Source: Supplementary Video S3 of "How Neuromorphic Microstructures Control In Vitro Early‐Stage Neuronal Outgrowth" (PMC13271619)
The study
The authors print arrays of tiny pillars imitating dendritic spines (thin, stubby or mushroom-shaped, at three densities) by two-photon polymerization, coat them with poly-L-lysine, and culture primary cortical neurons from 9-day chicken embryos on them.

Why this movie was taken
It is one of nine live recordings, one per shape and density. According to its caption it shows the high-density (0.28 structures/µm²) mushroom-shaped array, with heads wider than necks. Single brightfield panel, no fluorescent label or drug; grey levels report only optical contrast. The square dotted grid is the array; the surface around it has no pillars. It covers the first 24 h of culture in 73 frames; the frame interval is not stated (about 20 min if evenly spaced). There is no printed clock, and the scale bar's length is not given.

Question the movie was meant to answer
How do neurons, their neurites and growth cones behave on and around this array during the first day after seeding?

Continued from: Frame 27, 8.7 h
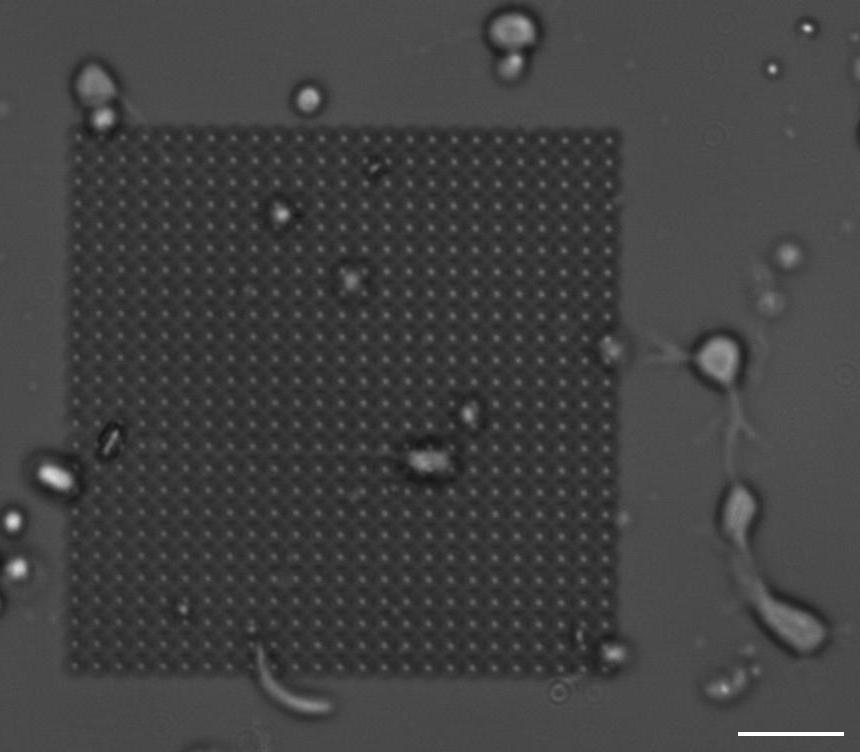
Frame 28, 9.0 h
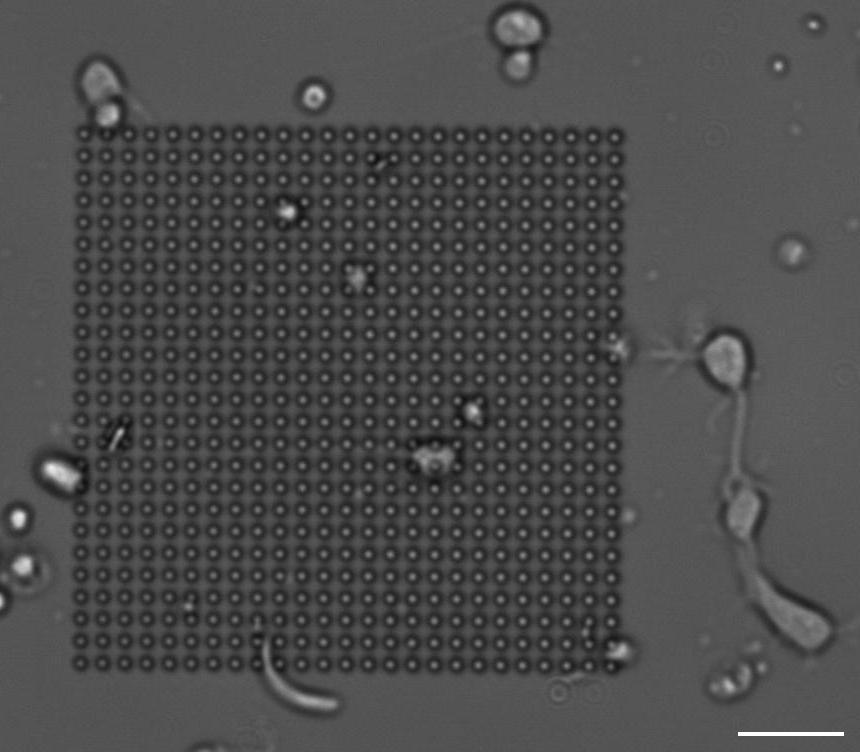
The upper neuron has turned its branched strand into a smooth, nearly uniform shaft that now reaches the oval neuron. The side branches seen partway down at 8.7 h are gone, and instead the shaft splits into a small loop with fine spikes against the oval soma. This probably reflects a growth cone advancing along the existing strand, with actin-rich protrusions collapsing behind it as microtubules fill the shaft. The oval neuron's own filopodia could also form the loop, and no synapse can be inferred. Sharper focus contributes, but cannot relocate the branching, so my 8.0 h rejection of the strand as a track now looks premature.

Toward the array, the fork has become one stalk with several splayed spikes, still short of the pillars. The far-side process is no longer visible outward; a blurred patch above the soma may be its mobile end swung across.

The lower link holds, and the large soma bears fine spikes at its outer end. On the pillars, the central cell's neurite now reaches about eight spacings, roughly two more than at 8.3 h, and its far part bows gently across the lane, so the rows channel it without pinning it to a straight line.

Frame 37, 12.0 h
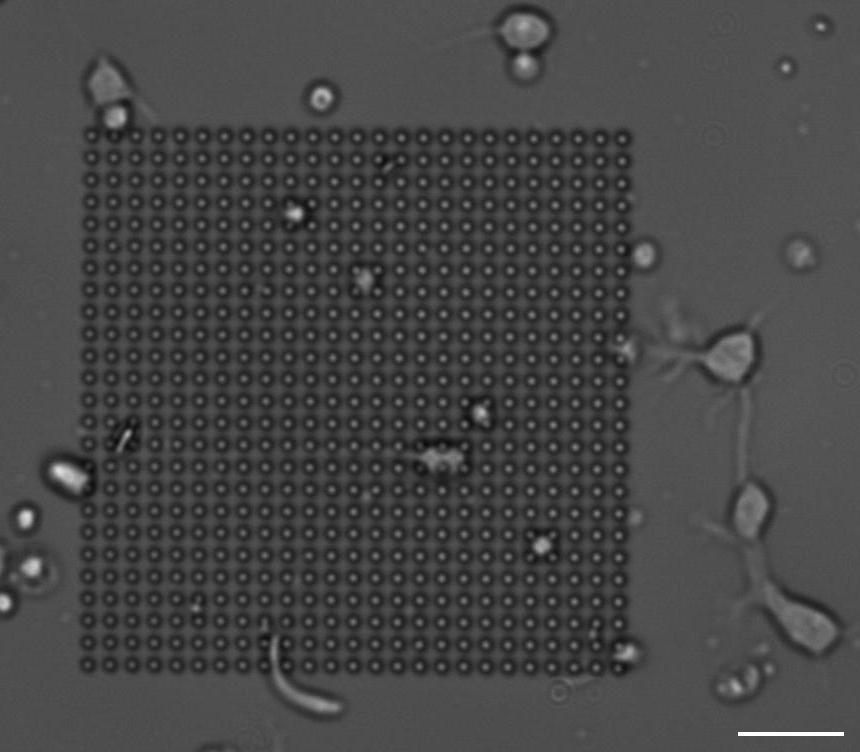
The upper neuron is investing more in its array-facing neurite. From 10.7 h its soma tapers into a thicker stalk with several branches, probably as microtubules and cytoplasm enter an actin-rich growth cone; the tips stop just short of the pillars. Its blurred outer process stood above the soma on a thin, beaded shaft from 10.0 to 11.3 h, then apparently swung toward this fork, so it remains poorly anchored. By 11.7 h a second, finer process had sprouted from the outer corner of the soma, toward the nearby round body. The loop at the oval soma vanished by 9.3 h and was only transient contact. The link persists but is thinner by 12.0 h. The oval neuron, which carried a short protrusion on its array-facing flank from 9.3 h, now extends a longer process there, and spikes sprout where the lower link meets the large soma.

On the pillars, the central cell has tapered toward its neurite, which lengthened to about ten spacings by 10.0 h, crossing most of the way to the array's far edge. It is brightest near the soma and still lies between the same two rows, so the array supports sustained outgrowth, probably guided by the rows.

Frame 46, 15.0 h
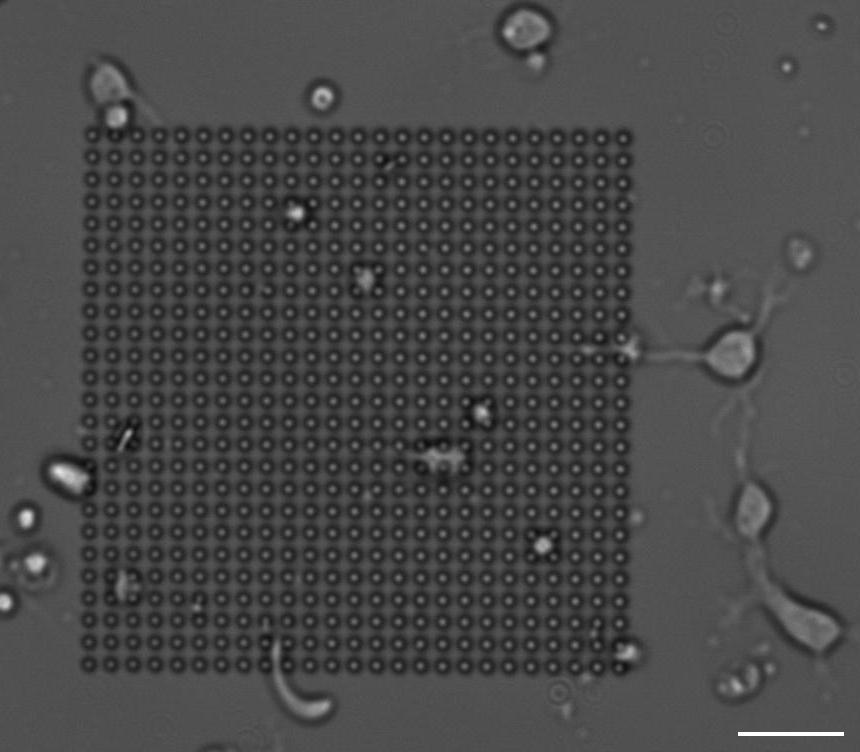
The upper neuron has committed its array-facing neurite far enough to cross onto the pillars, the first clear crossing from flat surface in this movie. Its branched growth cone resolved into one main shaft by 13.3 h, probably as microtubules filled one branch and the others retracted. The shaft then reached a small body already stuck at the array edge, which may have offered a foothold. By 14.7 h a thin, straight process continues beyond that body along a pillar row, and it persists at 15.0 h. This suggests guidance by the rows, although the neurite was already heading that way; whether it runs over the heads or between the necks cannot be seen.

Meanwhile, the link to the oval neuron becomes thin and beaded, with splayed filaments at its upper base, so resources may be shifting toward the array. The neuron remains multipolar with two distinct outer processes: the old mobile one, still on a beaded shaft with a bright end, and the newer one at its outer corner, now lengthened and branched toward the round body and apparently better anchored.

The central cell keeps its long neurite along the row, though faint toward the tip. A new body has landed on the pillars near the array's far lower corner by 15.0 h.

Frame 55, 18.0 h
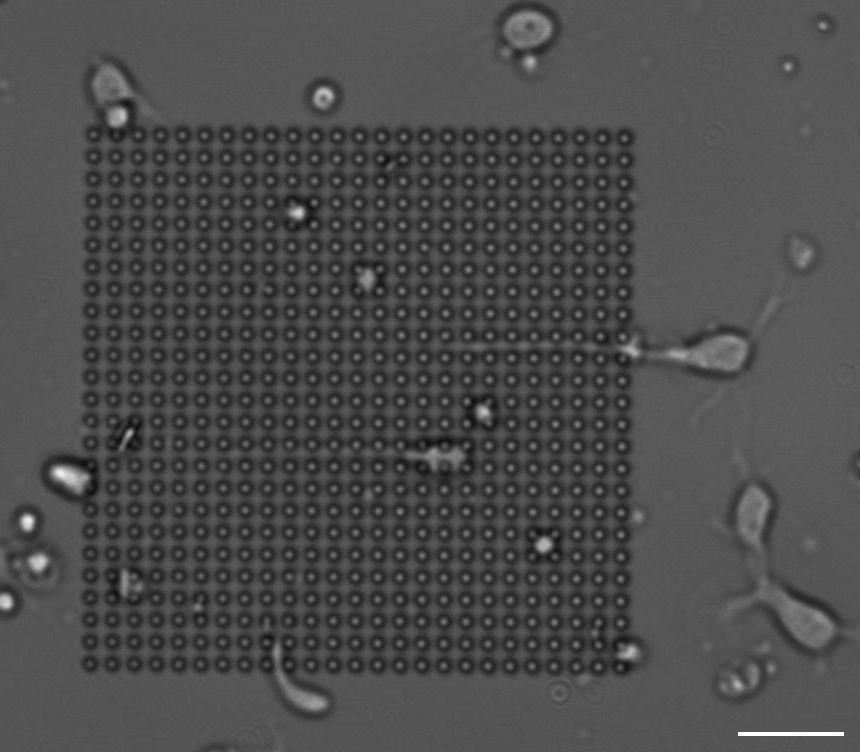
The upper neuron is polarizing toward the array. Its neurite grew about six more pillar spacings along the same lane by 17.0 h, led by a swollen growth cone whose fine branches reached across neighbouring rows, then paused with a forked tip. From about 16 h the soma became a teardrop drawn toward the array; this fits an anchored neurite under tension, though axon identity is unproven. The straight shaft appears between two pillar rows, supporting row guidance, although its height is unknown.

Competing processes are losing ground. The link to the oval neuron splayed, and by 18.0 h shows a gap, so it has detached or become too thin to see. The mobile outer process swung until 17.3 h, then at 17.7 h curved beneath the soma with its bright end apparently lying on the array-facing stalk, which probably explains the lumpy stalk at 18.0 h. The newer outer process points steadily toward the nearby round body.

On the pillars, the far part of the central cell's neurite left its row at about 16 h and slanted across several rows, by 18.0 h nearly to the newly landed body, so the rows do not bind it. The large lower neuron's branch toward the array has thickened and splayed, suggesting a new growth cone still on flat surface, while a stouter process leaves its outer end.

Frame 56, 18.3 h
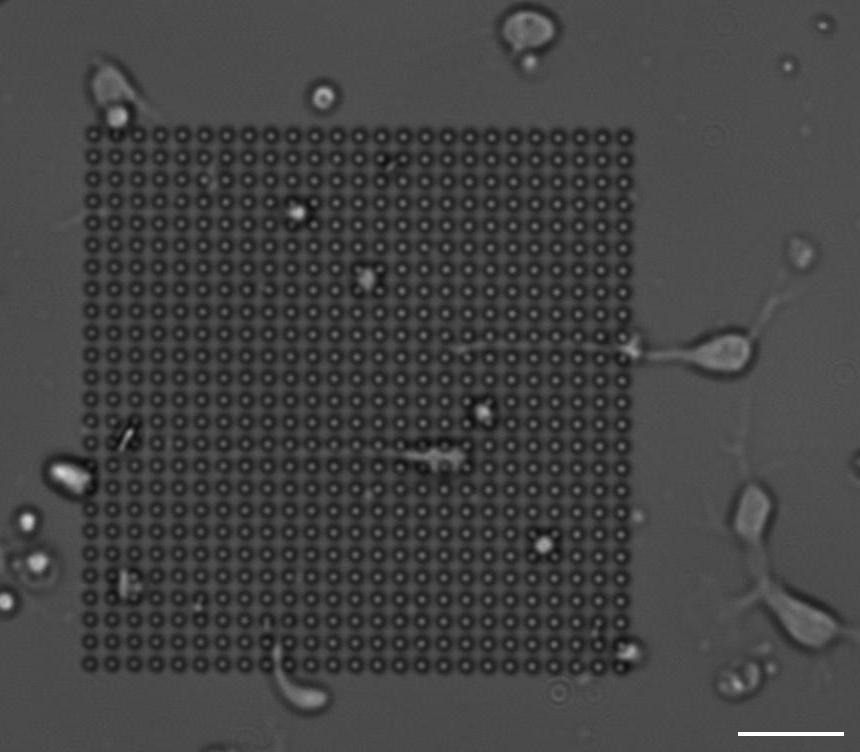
The upper neuron is holding its array-directed polarity while keeping a weak contact with the chain. The stalk between soma and array has gone from lumpy to slim and even, most likely because the mobile process that had swung onto it has withdrawn or been absorbed, though a bulge of cytoplasm drawn back into the now smoother, teardrop-shaped soma is possible. The neurite's tip has made no clear advance since 17.0 h and still bears a slightly thickened, forked end, probably a growth cone exploring on the spot.

The stray process below the soma has gone, and a faint strand with a side spike now spans most of the gap to the oval neuron, whose soma is more angular, so this link either re-formed quickly or had been too thin to see. On the far side, the thin process forks near the round body, without proven contact.

The large lower neuron's array-facing branch has slimmed, weakening the case for sustained growth there. The central cell's neurite persists between its rows, and its slanting far part is fainter, so any contact with the newly landed body is unproven.

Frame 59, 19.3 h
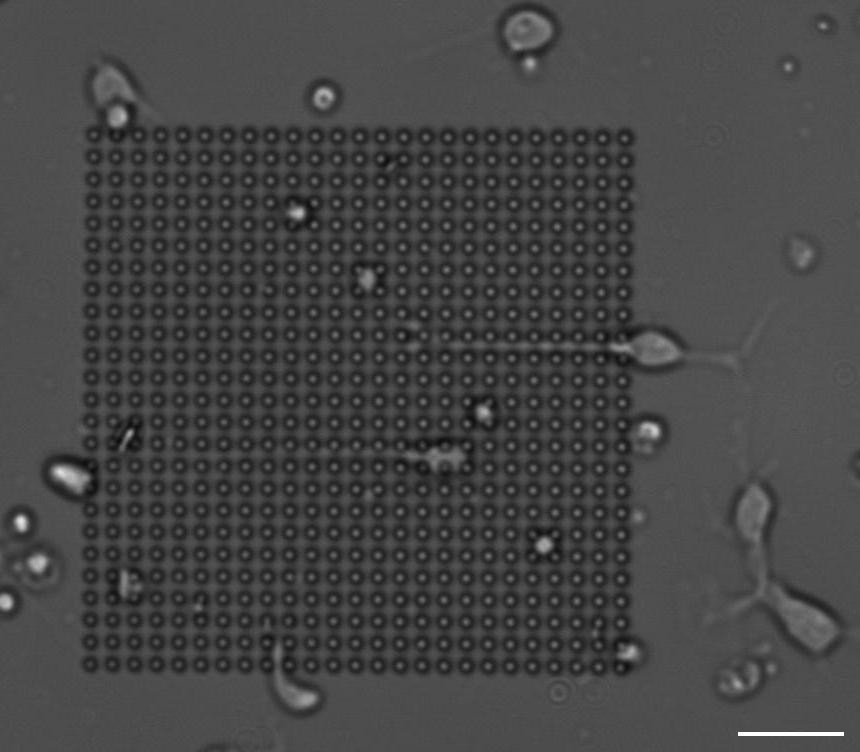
The upper neuron has pulled its cell body along its anchored neurite to the array edge, a saltatory move resembling the soma translocation of migrating neurons. The neurite moved first: after its long pause the growth cone advanced about two spacings along its lane by 19.0 h, while the soma stretched into a longer teardrop whose rear held. By 19.3 h the tip had gained nothing further, but the rear had released and moved nearly three pillar spacings, and the stalk had been absorbed into a compact, spindle-shaped soma beside the pillars. In migrating olfactory interneurons, leading-process extension raises membrane tension, which triggers actomyosin contraction and soma translocation (PMC11790904); the order here fits that sequence, though neither tension nor myosin is reported.

The shaft now stands out more clearly, ending in a forked growth cone. Behind the soma, a new trailing process runs back to a fork near its former position, where the outer process and faint link to the oval neuron still converge, suggesting adhesion there resisted the pull.

The oval and large lower neurons held their positions, so little of that force reached them. The central cell's neurite persists, and its far part has largely left the slanting path and lies along the row again.

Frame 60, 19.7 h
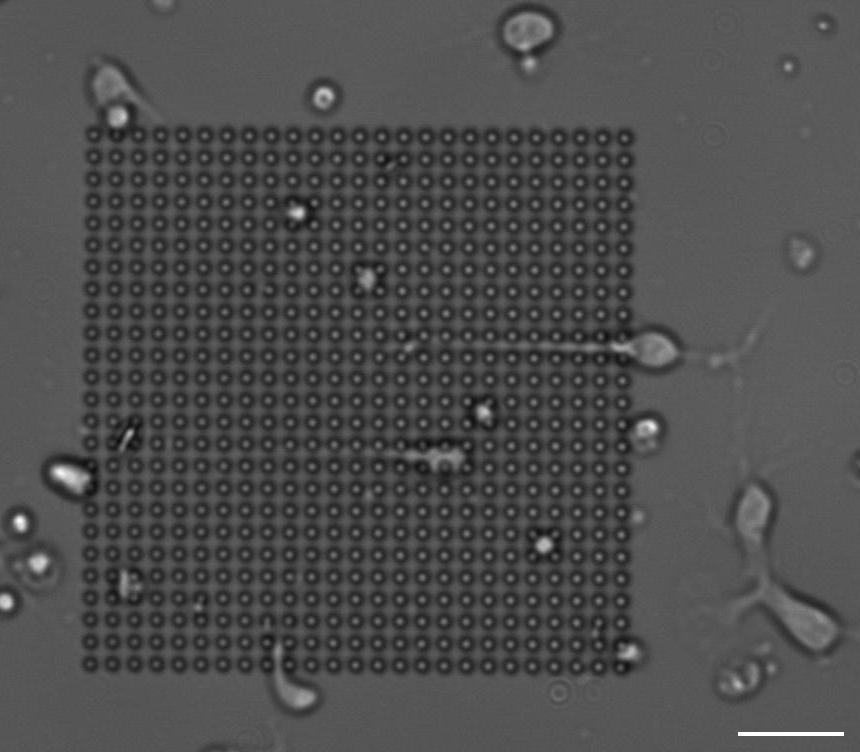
The upper neuron has paused after its jump to the array edge and is now thinning what it left behind. Its front has not advanced, while its rear has drawn in slightly and rounded, as if the last of the contraction is spent and the soma is relaxing into a compact shape. The trailing process is much thinner next to the soma, and a small swelling now sits just short of the fork. This is probably cytoplasm left as a bead when the stretched membrane narrowed, though a small retracting growth cone is possible. The faint link to the oval neuron also looks beaded, yet the fork and oval soma hold, so the rear remains tethered.

In the pillar lane, the neurite keeps its shaft and its growth cone is still forked. The branch along the lane now carries the brighter swelling and has edged forward, while the one reaching across the neighbouring row is fainter, so growth may be shifting to the branch in line with the rows. The large lower neuron and the central cell's neurite show little change.

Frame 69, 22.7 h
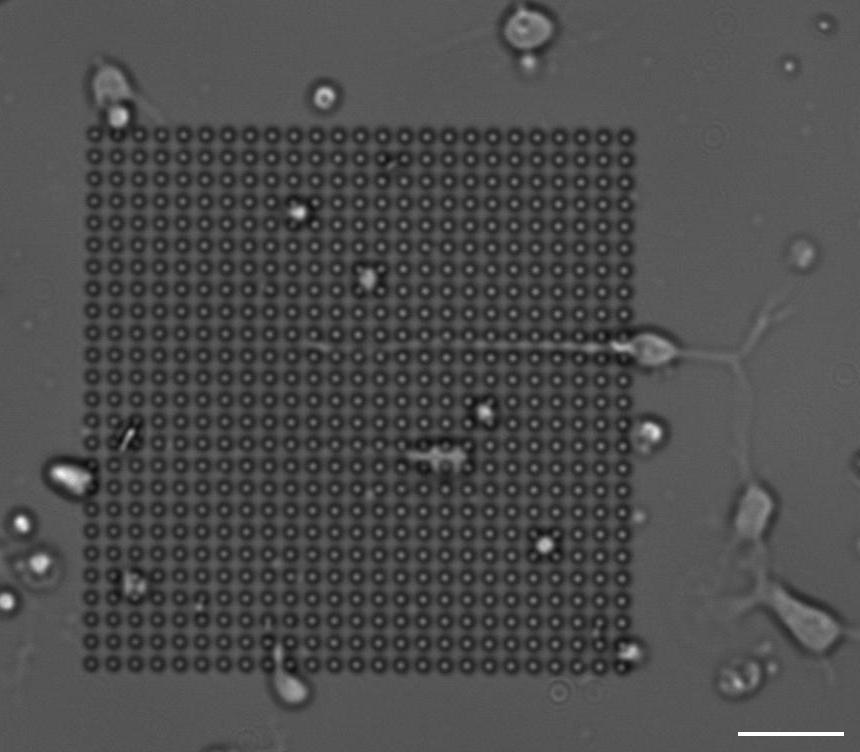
The upper neuron is lengthening its leading neurite while its soma stays parked at the array edge, so outgrowth continues without cell-body movement. The growth cone's fork resolved into one swelling by 20.0 h, and the tip has since gained about four pillar spacings, forking again and briefly veering toward the next row at 22.0 h before returning. This fits microtubule extension behind a growth cone that tests other directions but is steered back by the rows. Behind the soma, the bead vanished by 20.0 h and the trailing process became a smooth, straight strand, so it was probably cytoplasm redistributing. The fork still anchors it, and its outer branch now ends in splayed tips, short of the round body.

The lower chain is loosening. From 21.3 h the oval neuron's broad link frays into separate strands; a looping side process at 22.0 h gives way to a diffuse, filamentous fringe as its soma shortens, suggesting released tension and renewed actin-driven probing. The large lower neuron keeps a steady outer process that leaves the field.

The central cell's neurite thickened near its soma at 21.3 h and has since thinned there, but it still runs about ten spacings along its row. The body at the lower edge is now a rounded teardrop tethered to the pillars by a stalk.

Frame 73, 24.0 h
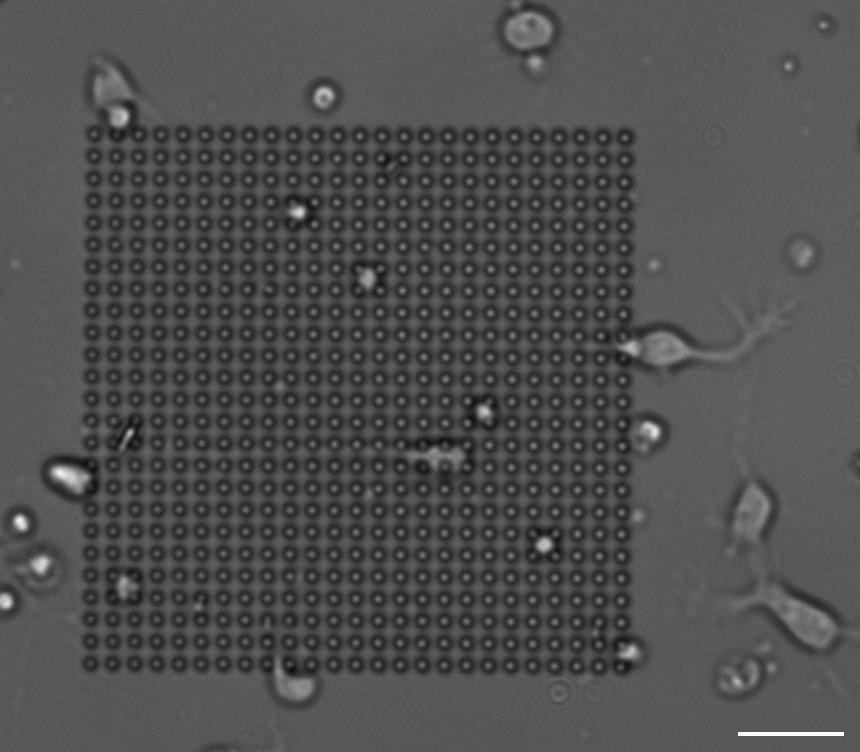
The upper neuron is reversing its polarity, giving up the pillar lane and reinvesting in its outer process on the flat surface. Its leading neurite still ran far into the lane at 23.3 h; by 23.7 h its shaft had lost about half its contrast while a swollen tip remained within one spacing of its former place, and by 24.0 h a bright stub at the array edge continues only as a faint trace. The shaft therefore thinned in place rather than simply being reeled in, probably as cytoplasm drained back and microtubules were lost. The soma has recoiled about half a spacing off the array, while its rear process has thickened and its outer branch bears a broader spread of filopodia-like spikes, with material probably redistributed rearward. My view that this polarity was committed was therefore wrong: row guidance did not ensure a lasting neurite.

Focus is not the cause, because the central cell's neurite, between rows on the same array, keeps its contrast and its length of about ten spacings. Its persistence also argues against a general loss of adhesion to the pillars. The link to the oval neuron remains faint and beaded. The lower-edge body has rounded further, perhaps easing tension on its stalk.

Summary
Dissociated neurons rebuild polarity by testing adhesion. Actin-driven protrusions explore, microtubules probably stabilize some, and actomyosin pulls against attachments. At 0 h most somata were compact. By 2.0 h one neuron beside the array had extended a long process, largely withdrawn by 2.3 h. It joined two others in a chain by 4.7 h, whose links thinned, thickened and zippered under probable tension. From 7.0 to 12.0 h its array-facing filopodia gave way to a branched neurite, which entered a pillar lane by 14.7 h and grew about six spacings from 15.0 to 17.0 h. After a pause its growth cone advanced by 19.0 h, and its soma jumped to the array edge by 19.3 h; the neurite kept growing until about 23 h. By 24.0 h only a stub and faint trace remained, the soma had recoiled, and the outer process had thickened and branched. Meanwhile the central pillar-bound cell stayed in place and grew one neurite along a row: about five spacings by 4.3 h and ten by 10.0 h, still there at 24.0 h.

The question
The movie answers this partly. On flat surface, neurites branch, swing, withdraw and contact other cells (5.7 and 8.0 h), with splayed tips at 24.0 h. On the array, two neurites run mainly straight between rows, supporting guidance; on silicon pillars, dorsal root ganglion neurites also align less where spacing is wider (PMC5180168). Guidance is not strict: the upper neuron's growth cone forks across neighbouring rows (17.7 to 19.7 h), and the central neurite's far part slanted across rows from about 16 to 19 h before lying along its row again. Nor does it ensure permanence, since one neurite was lost by 24.0 h and the other lasted. Most other pillar-bound bodies barely moved or grew, though some may be debris or dying cells. With so few neurons, no flat-only field and unknown neurite height, the movie cannot separate mushroom shape, density and edge effects, or identify axons.

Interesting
First, the upper neuron switched its dominant process within about 40 min (23.3–24.0 h), some hours after translocating. The lane shaft thinned in place as the outer neurite thickened, while the central cell's neurite on the same array held. Local loss of adhesion could have freed material, or polarity signals may have flipped. The reversal is clear; the cause is a guess. Imaging actin, microtubules and paxillin, and cutting the leading neurite by laser, would test whether losing it triggers regrowth behind.

Second, the neurite entered the array through a small body already stuck at its edge. That body may have been a foothold for crossing the step, or merely lay in the path. One crossing gives low confidence; comparing crossings at edges with and without placed adhesive beads would test it.

Third, the body at the lower edge stayed tethered to the pillars while it swung, folded and changed from crescent (0.0 h) to rounded (24.0 h). Pillar contact may anchor it strongly at one end. The tether is fairly clear, but whether it is a neuron at all is uncertain; tubulin staining with electron microscopy, plus gentle flow, could test both.

